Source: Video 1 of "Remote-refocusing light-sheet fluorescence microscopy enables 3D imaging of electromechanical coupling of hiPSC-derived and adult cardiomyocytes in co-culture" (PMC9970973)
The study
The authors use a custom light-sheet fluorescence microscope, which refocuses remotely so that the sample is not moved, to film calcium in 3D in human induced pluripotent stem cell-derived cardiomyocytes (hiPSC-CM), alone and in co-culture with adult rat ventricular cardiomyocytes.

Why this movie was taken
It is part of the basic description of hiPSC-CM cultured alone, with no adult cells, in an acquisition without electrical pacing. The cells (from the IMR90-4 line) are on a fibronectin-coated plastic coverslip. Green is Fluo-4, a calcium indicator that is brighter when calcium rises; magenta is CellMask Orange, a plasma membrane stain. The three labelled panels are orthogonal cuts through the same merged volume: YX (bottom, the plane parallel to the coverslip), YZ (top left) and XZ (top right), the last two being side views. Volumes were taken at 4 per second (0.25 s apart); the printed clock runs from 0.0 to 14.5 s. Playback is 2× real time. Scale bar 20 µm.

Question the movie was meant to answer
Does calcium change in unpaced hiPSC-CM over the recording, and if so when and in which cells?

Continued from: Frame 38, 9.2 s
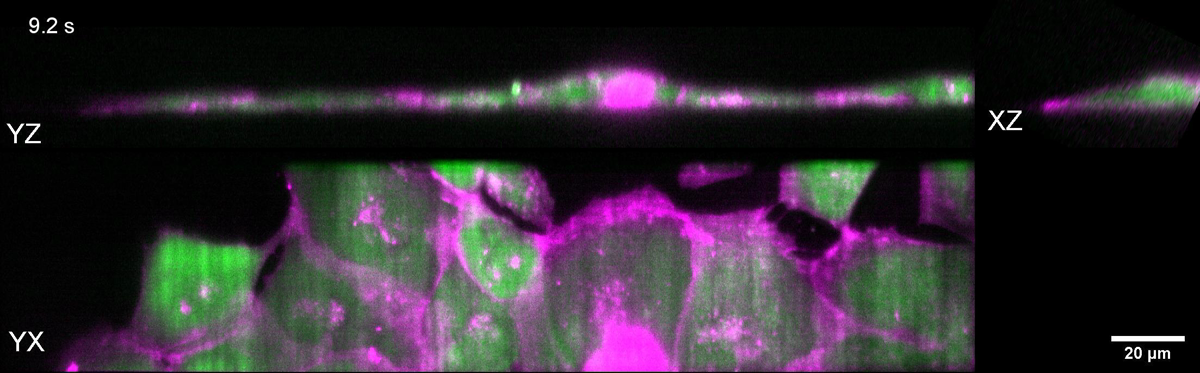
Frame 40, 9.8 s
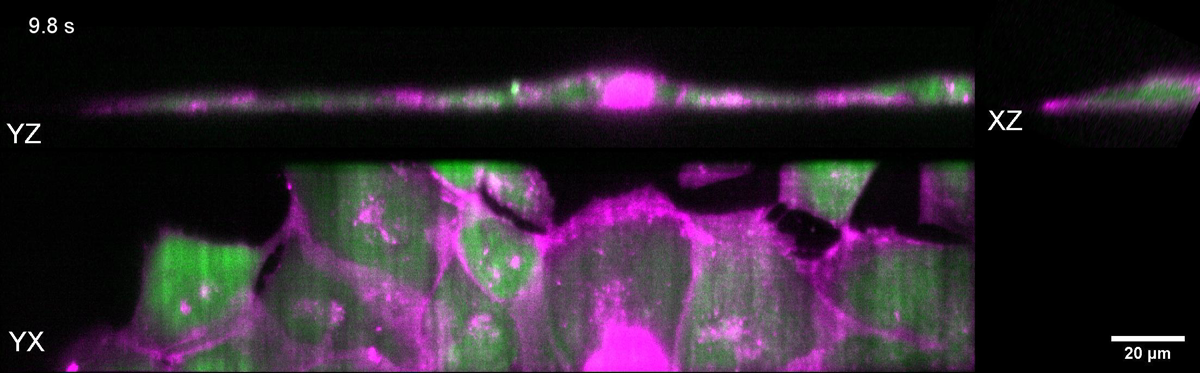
The sheet is clearing its second beat, with SERCA and the sodium-calcium exchanger probably still doing most of the removal and no cell re-firing. Fluo-4 falls through both volumes in the marginal cell, the upper-edge cells, the broad cells and the far-right cell, and the decay is again gradual, with the marginal cell still well lit about a second after the peak.

The step predicted for the marginal cell's neighbour now occurs. By 9.5 s its cytoplasm has faded below the rounded area beside the CellMask cluster, which stays relatively brighter at 9.8 s. The same reversal followed the first peak by a similar delay. This area therefore lags the cytoplasm on both rise and fall in both beats, as expected of a nucleus exchanging calcium by diffusion through its pores, although dye behaviour there may set part of the contrast. The marginal cell also evens out around its CellMask clusters. Membranes and gaps show no detectable relaxation.

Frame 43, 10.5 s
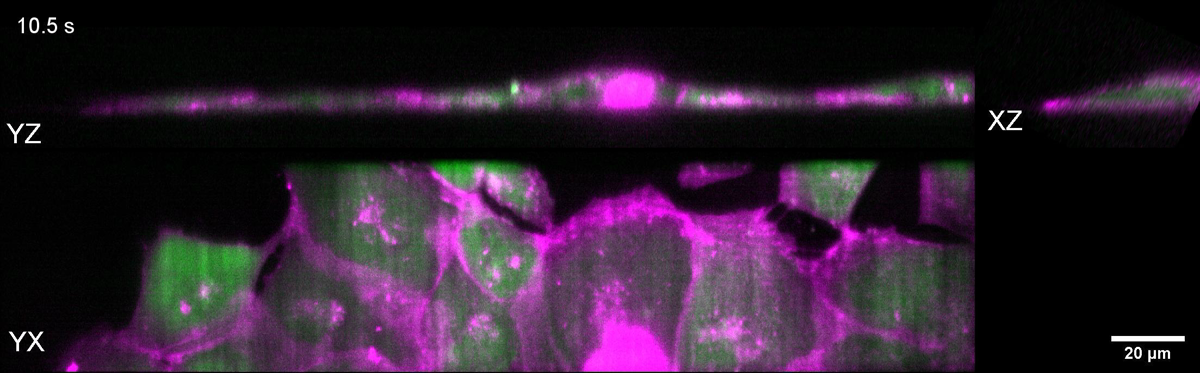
The sheet moves into the late tail of its second beat, with no cell re-firing as a whole. Fluo-4 falls in small, shrinking steps in the marginal cell and more faintly in the small rounded, broad and far-right cells. The far upper-edge cell interrupts its fall: part of it brightens again at 10.0 s, then fades by 10.2 s, probably another local release from ryanodine receptors on top of ongoing clearance.

About 1.7 s after the peak, the broad cells have little left to lose, much as they did at the same delay after the first beat. The decay time course therefore looks repeatable, consistent with SERCA and the sodium-calcium exchanger slowing as cytosolic calcium nears its diastolic level. The unresponsive CellMask-rich cell stays level, so bleaching adds little or nothing to the fall.

The neighbour's probable nucleus dims too but stays slightly brighter than its cytoplasm, so calcium is probably still leaving it by diffusion, although fixed dye differences may now account for much of that contrast. Membranes and gaps hold still, so mechanical relaxation remains undetected.

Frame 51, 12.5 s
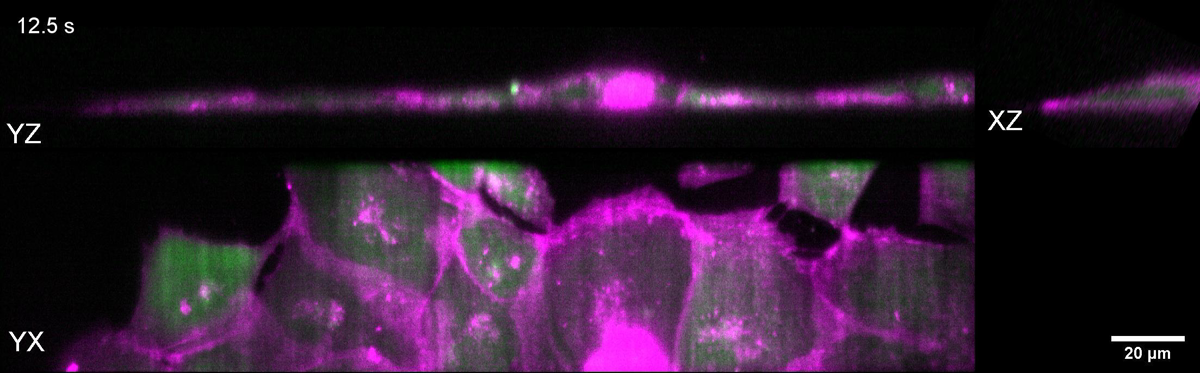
The sheet returns to diastole after its second beat: no cell beats, and calcium removal tapers off. Fluo-4 drifts down in the marginal cell, with small losses in the small rounded and far-right cells and little in the dim, broad ones. Because the CellMask-rich cell stays level under the same light, this drift is probably the end of clearance rather than bleaching.

Local release returns in the far upper-edge cell, with patches a few micrometres wide at 11.5 s and, in a different part of the cell, at 12.2 s, each gone by the next volume. Release sites in this cell evidently fire between beats without recruiting the whole cell.

The cells are now more than 4.2 s past their last upstroke, still short of the previous 5.5 to 6 s interval, so the absence of a beat is expected. If the rhythm is regular, the next should start at about 13.5 to 14.2 s, just inside the recording.

The neighbour's rounded area stays faintly brighter than its cytoplasm, as it does at rest, again suggesting a fixed dye component. Membranes and gaps remain still.

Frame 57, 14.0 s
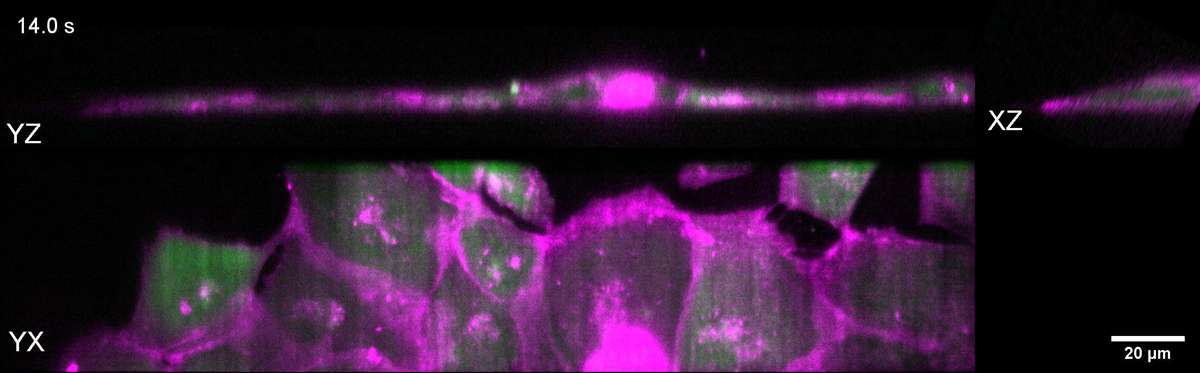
No cell beats through 14.0 s, and diastolic calcium has settled: the marginal, small rounded and far-right cells lie at or slightly above their levels before the first two beats, so bleaching is not detectable over the recording. The broad cell beside the far-right one behaves differently. Its whole outline now rests about a quarter brighter than before the first beat, so its diastolic calcium is probably creeping up, although uneven dye or focus could contribute.

Local releases continue in the upper-edge cells, in the triangular one at 13.0 s and in the far one at 13.8 s; by 14.0 s the far one is slightly brighter across most of its area. Such late release can depolarise a cell through the sodium-calcium exchanger in other pacemaking cells, but whether it does so here is not shown.

The pause since the second upstroke now exceeds about 5.7 s, using up most of the predicted window. A beat in the next volume would still fit a regular rhythm; continued silence would mean that the interval varies. Membranes and gaps hold still.

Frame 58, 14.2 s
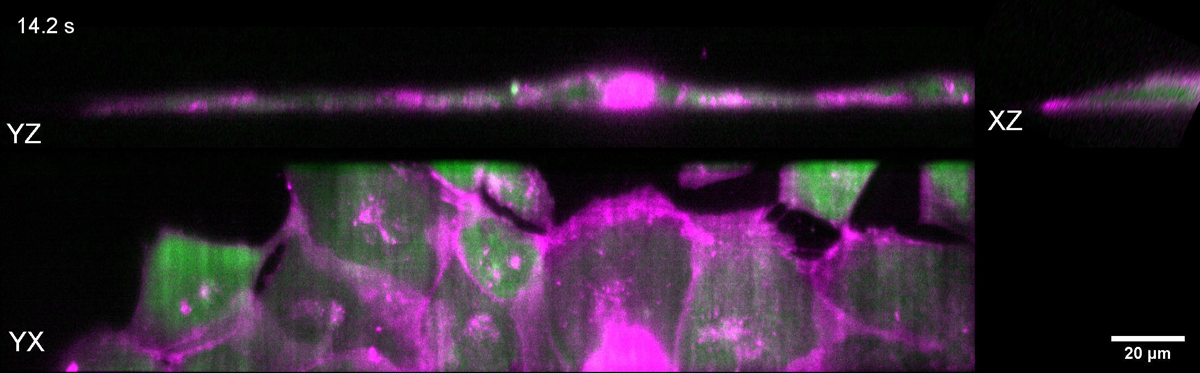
The sheet fires a third spontaneous beat, as a roughly regular rhythm predicted. Fluo-4 is at its diastolic level in most cells at 14.0 s, then rises by 14.2 s in the marginal cell, the small rounded cell and the upper-edge cells, including two separated by a gap. Both of those brighten in the same volume, so diffusing calcium cannot link them across the empty space; a shared action potential, probably conducted through connected cells, fits better. The CellMask-rich cell again stays flat.

Upstrokes are now spaced about 5.5 to 6 s and 5.75 to 6.25 s apart, equal within sampling, at roughly 10 beats per minute. A single intrinsic pacemaker, perhaps outside the field, could set this rate.

The marginal cell's neighbour responds strongly, by about 65%, and the far-right cell by about 40%, while the broad cells gain only 20 to 30%. In all three beats, the two upper-edge cells flanking the gap are furthest along in the first volume and the far-right cell is among the last, so a small timing or kinetic difference repeats. Conduction order, release speed and slice timing remain possible. Membranes show no detectable shortening.

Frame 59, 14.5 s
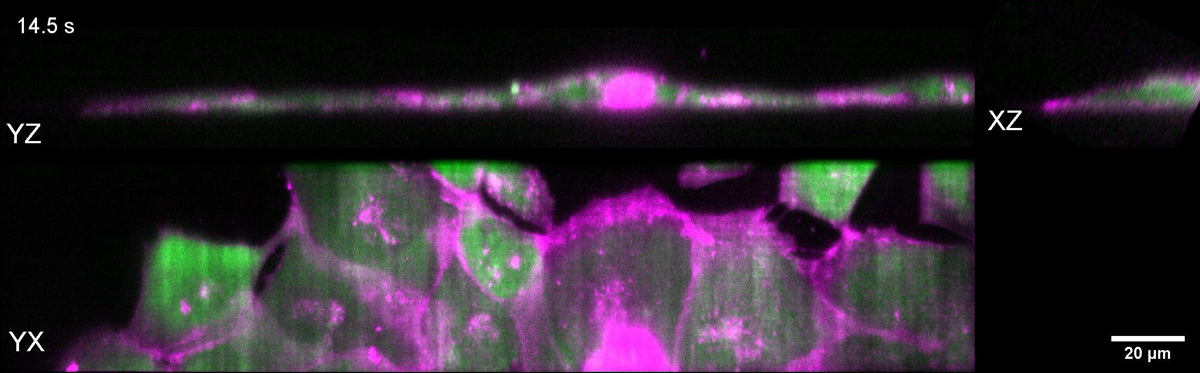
The third beat is still in its upstroke as the recording ends, with calcium entry and release outpacing removal. Fluo-4 climbs further in the marginal cell and its neighbour, the small rounded, broad, upper-edge and far-right cells, while the CellMask-rich cell stays flat for a third beat. In the marginal, rounded and far-right cells, the signal is lower than at the second volume of either earlier beat. The beat may be weaker again, or may have been caught slightly earlier; without its peak this stays open.

In the neighbour, cytoplasm brightens while the rounded area beside the CellMask cluster stays darker, the third time this probable nucleus has lagged a rise. Membranes and the gap hold position, so no shortening is detectable.

Unpaced, these cells therefore fired three spontaneous transients about 6 s apart, shared by nearly all visible cells within the sampling limit. That fits electrical coupling, though neither voltage nor gap junctions were measured, and this beat's peak and decay go unseen.

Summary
These hiPSC-CM form a thin sheet that generates its own beats. In cardiomyocytes generally, an action potential opens L-type channels, the entering calcium triggers sarcoplasmic reticulum release, and SERCA and the sodium-calcium exchanger then clear it. Here Fluo-4 shows only the calcium part of that cycle.

The cells began in the tail of an earlier beat. They fired a first transient between 2.2 and 2.5 s, peaked near 3.0 to 3.2 s, and cleared calcium over more than two seconds. A second began between 8.0 and 8.2 s, peaked near 8.8 s, about a fifth smaller in most cells, and decayed with a similar time course. A third began between 14.0 and 14.2 s and was still rising at the end. Levels before successive beats did not fall, and one unresponsive cell kept its signal throughout, so bleaching explains neither the dimming nor the smaller second beat.

Cells across the field rose and fell together, with no travelling front resolved, so a shared action potential, probably conducted through gap junctions, fits better than diffusing calcium. Between beats, two upper-edge cells released calcium in small spots lasting about one volume.

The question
Yes: calcium changes without pacing. Nearly all visible cells share three transients about 6 s apart, roughly 10 per minute, with onsets at 2.2–2.5, 8.0–8.2 and 14.0–14.2 s; compare 2.0 and 7.8 s with 3.5, 9.2 and 14.5 s. The marginal, small rounded, broad, far-right and most upper-edge cells take part. The CellMask-rich cell across the slit from the small rounded cell never responds. Fluo-4 over the intensely CellMask-stained body rises with each beat, but may come from cells around it.

The movie answers whether, when and where clearly, within 0.25 s sampling. It answers only partly how cells are coordinated: the initiating cell, conduction delays and absolute calcium levels are unresolved, and two intervals cannot establish regularity.

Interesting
1. Two upper-edge cells flash locally between beats, for example at 6.0, 8.0, 11.5 and 13.0 s, in spots a few micrometres wide and up to about 40% brighter, with no CellMask change. They are probably spark-like ryanodine receptor releases, known in hiPSC-CM [PMC3567046], and the same cells lead each onset. Confidence in the flashes is high; in any pacemaking role, low. Fast line scans with ryanodine or exchanger block would test it.

2. In the marginal cell's neighbour, and less strongly in other cells, a rounded area lags the cytoplasm on rise and fall. It is probably a nucleus exchanging calcium by diffusion, as in other cardiomyocytes [PMC10046765]. I am confident of the lag, less of its identity. A nuclear stain with targeted indicators would test it.

3. No cell moves by more than about 0.1 µm with a beat, whereas the study's co-culture without a myosin inhibitor visibly shifts in places by about a micrometre. An inhibitor here, immature myofibrils or firm adhesion could explain this; the caption does not say. Repeating with and without the inhibitor would separate these.

4. The second beat is weaker in most cells, and one broad cell's resting Fluo-4 climbs by about a quarter over the recording. Incomplete store refilling and slow calcium gain are possible causes. Confidence in the measurements is fair, in the causes low. Longer recordings with caffeine to gauge store content would help.

